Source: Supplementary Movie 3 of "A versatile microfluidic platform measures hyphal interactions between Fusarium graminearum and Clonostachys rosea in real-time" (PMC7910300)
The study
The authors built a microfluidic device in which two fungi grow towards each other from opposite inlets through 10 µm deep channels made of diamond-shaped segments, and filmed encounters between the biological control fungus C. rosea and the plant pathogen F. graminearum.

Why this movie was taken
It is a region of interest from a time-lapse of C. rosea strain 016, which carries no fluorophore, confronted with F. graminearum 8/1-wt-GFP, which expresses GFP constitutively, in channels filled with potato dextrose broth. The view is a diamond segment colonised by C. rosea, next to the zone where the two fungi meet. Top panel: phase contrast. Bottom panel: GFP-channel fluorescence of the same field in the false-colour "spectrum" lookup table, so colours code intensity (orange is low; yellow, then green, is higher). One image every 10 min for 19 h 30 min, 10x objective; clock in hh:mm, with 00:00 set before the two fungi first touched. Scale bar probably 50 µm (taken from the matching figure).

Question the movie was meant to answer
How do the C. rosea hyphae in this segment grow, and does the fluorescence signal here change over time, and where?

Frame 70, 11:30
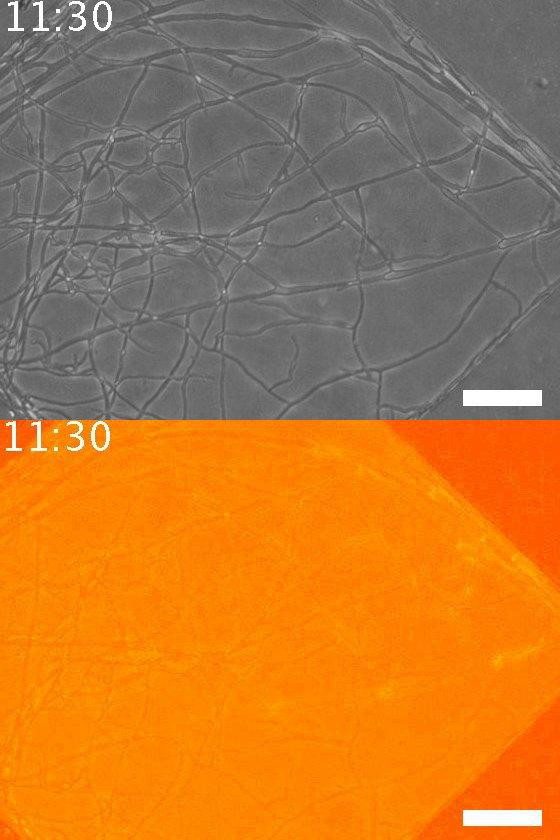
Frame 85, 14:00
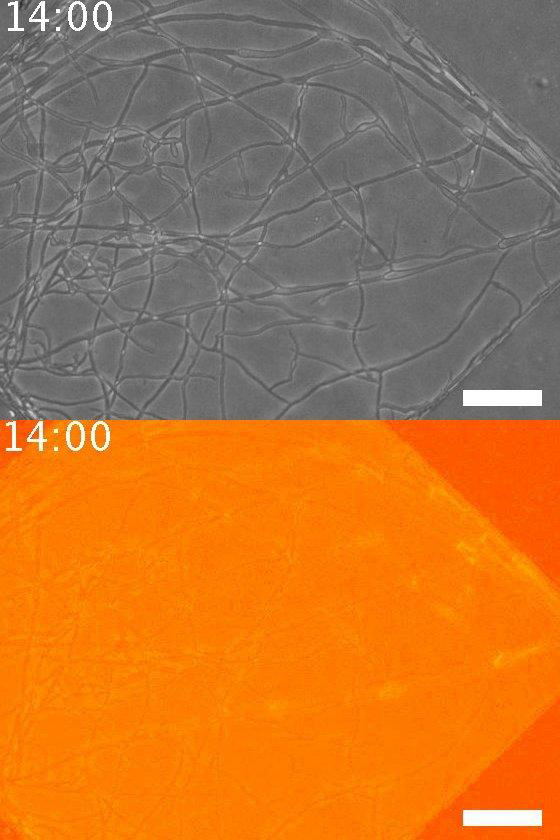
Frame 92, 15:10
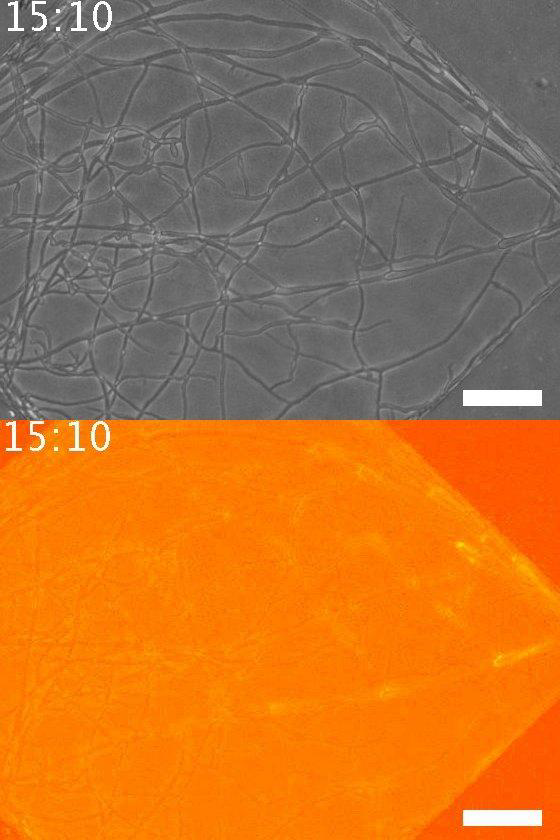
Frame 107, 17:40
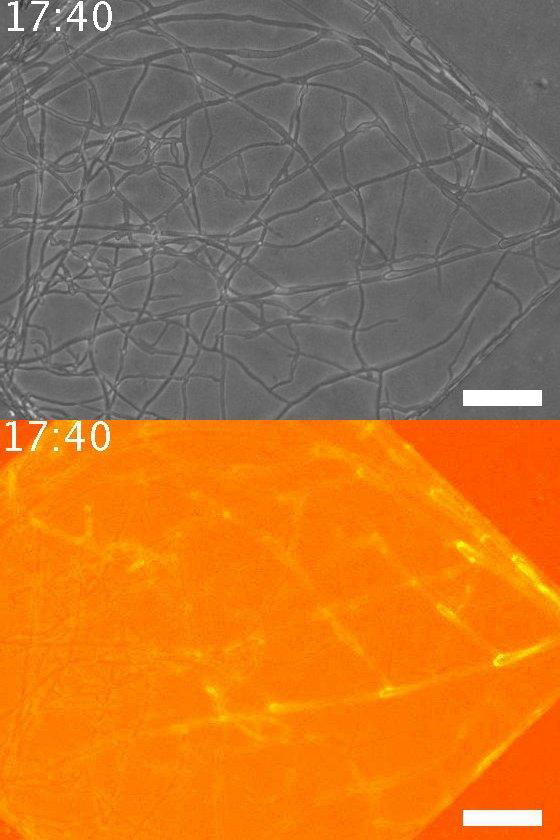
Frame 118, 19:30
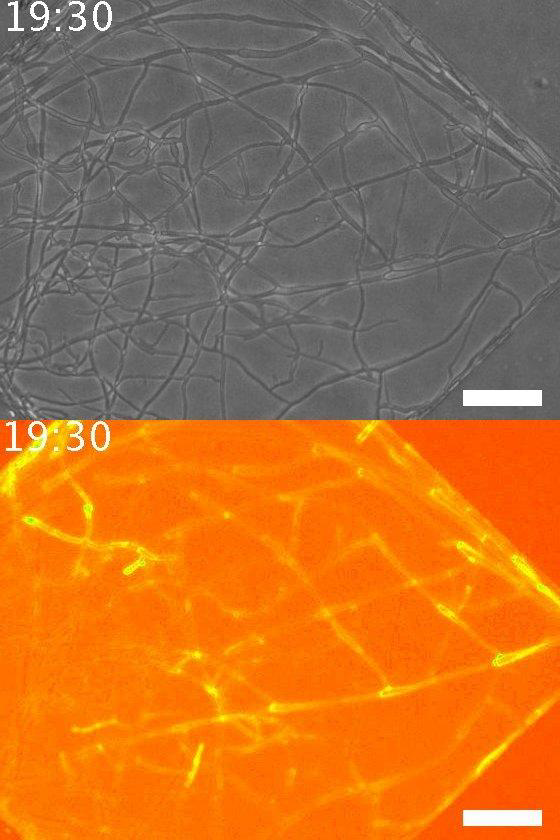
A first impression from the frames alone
Individual far-side compartments light up late with abrupt ends, including young branches. Seen: far-side hyphae emerge from about 16:50. An isolated stretch below the lower trunk lights up around 18:00–18:20, and another far-side stretch becomes strong between 18:50 and 19:30. Several end abruptly with no visible bright path from the corner. Branches that emerged around 17:00 and 18:00 are bright almost to their tips, whereas free tips near the corner stay dim. Established: septal pores can be plugged in filamentous ascomycetes. Inference: compartments switch state separately, and age alone does not explain which ones. Permeabilisation, induced autofluorescence, local uptake, or fusion with a GFP-carrying hypha are all possible. An undetected Fusarium hypha entering from outside the view must also be excluded.

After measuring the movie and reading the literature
One piece of predator filament lights up late
Late in the film one 20-25 µm piece of an older filament of the unlabelled predator fungus becomes strongly green while the same filament on either side stays dark, but a faintly green filament crossing it brightens at about the same time and may be feeding it.

No test here shows a septum, a closed pore or the identity of the signal, and two parts of the first reading did not hold up.

What holds is one clear event. In a C. rosea hypha already present before the second rise, a stretch of 20-25 µm brightens from about frame 107 and ends some 85 units above the medium, while the same hypha stays at background towards the trunk and below. It rises in place with nearly fixed ends. The separately encoded wider movie shows the same. A second hypha in the upper left is lit up to one node from 17:00 and beyond it only about two hours later, though new growth beside it may contribute.

What does not hold: first, the rod is not cut off. A hypha crossing it is faintly lit on both sides, from frame 106 on the left and 110 on the right, whereas none of six parallel control lines changes. It may supply the rod. Second, the crop hides a route to the upper far-side hyphae: a lit bundle along the channel wall in Movie 2. Third, picking new growth from phase images without looking at fluorescence gives 2 of 8 bright pieces far from the corner and 2 of 7 nearer. The impression of bright young far-side branches therefore rests on hand-picked examples. The count of separate pieces also changes with threshold.

Registration shows that the 'far side' is the side facing Fusarium. Fusarium itself is an unlikely source of these shapes: the one hypha that entered the diamond stopped about 28 µm outside the crop and faded, and the signal is several times weaker than Fusarium's. Collapse of the rod is not supported by phase contrast.

The best account is unequal filling of a connected network, with restricted exchange between some neighbours. Plugged septa causing unequal neighbours are known from Aspergillus. Green autofluorescence induced by the fight remains possible: the paper's dark control channels had no prey, and C. rosea against itself is shown only in bright field.

The paper reports GFP in this network, plots its mean and proposes transport; its printed 19:30 frame shows the patches without comment. Left as new is one strongly lit stretch between dark parts of the same hypha, in one recording. Bleaching it, staining septa and taking a spectrum would decide.

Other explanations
1. Wholly separate compartments switching on their own, without a link (the first reader's reading): about 15%. For: dark gap and dark lower side. Against: crossing hypha lit from frame 106, hidden wall route.
2. Induced autofluorescence of a stressed compartment: about 20%. Against: no phase change; control-channel C. rosea dark. Those controls had no prey, and the C. rosea self-interaction is shown only in bright field, so this is not excluded.
3. Permeabilised compartment filled from the medium: about 8%. Passive filling should not exceed the medium, yet the rod ends about 85 above it.
4. Undetected Fusarium: about 4%. One hypha entered the diamond, but stopped about 28 µm left of the crop and faded from 104 to 19; signal in the region is at most about 45 against 240 for Fusarium. The rod's hypha was there before lighting. A faint dying fragment is not strictly excluded.
5. Optical or codec artefact: about 3%; present in two encodes, focus stable.
(These overlap with the best explanation.)

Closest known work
Nearest: PMC7910300 (source, opened): same recording, GFP in the predator's network. Left over: one stretch brightening far more than its own hypha on both sides.
PMC5519613 (opened): Aspergillus niger septa are plugged by Woronin bodies (about half of the most apical, all beyond the ninth compartment), so neighbours differ in content. Same kind of compartment difference; other fungus, no prey.
PMC6972715 (opened): Woronin-body closure keeps GFP uneven between hyphae in Aspergillus oryzae and stress changes plugging. The GFP is the fungus's own.
PMC9225460 (opened): GFP-tagged C. rosea attacking Botrytis; label in the predator, no transfer from prey in the passages read.
PMC5656841 and PMC10023807: abstracts in search only. Schmieder et al., trunk-hypha transport, cited by the source: not found, not read.

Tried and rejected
Rod as an isolated compartment: narrowed, because its crossing hypha lights faintly from frame 106 with 0 of 6 control lines doing so. Far-side young branches brighter than near ones: not supported by the count (2 of 8 against 2 of 7). Lysis: a first measurement suggested phase loss (0.871 to 0.918); measuring the minimum across the hypha with neighbour controls removed it. Pixelwise phase change is nearly unrelated to signal (Spearman 0.02), although the 59 brightest pixels show +0.02. A right-to-left pulse along the wall bundle was not seen. No evidence for codec refresh. Counting bright pieces as compartments was dropped as threshold-dependent. A check returned nothing and was redone.

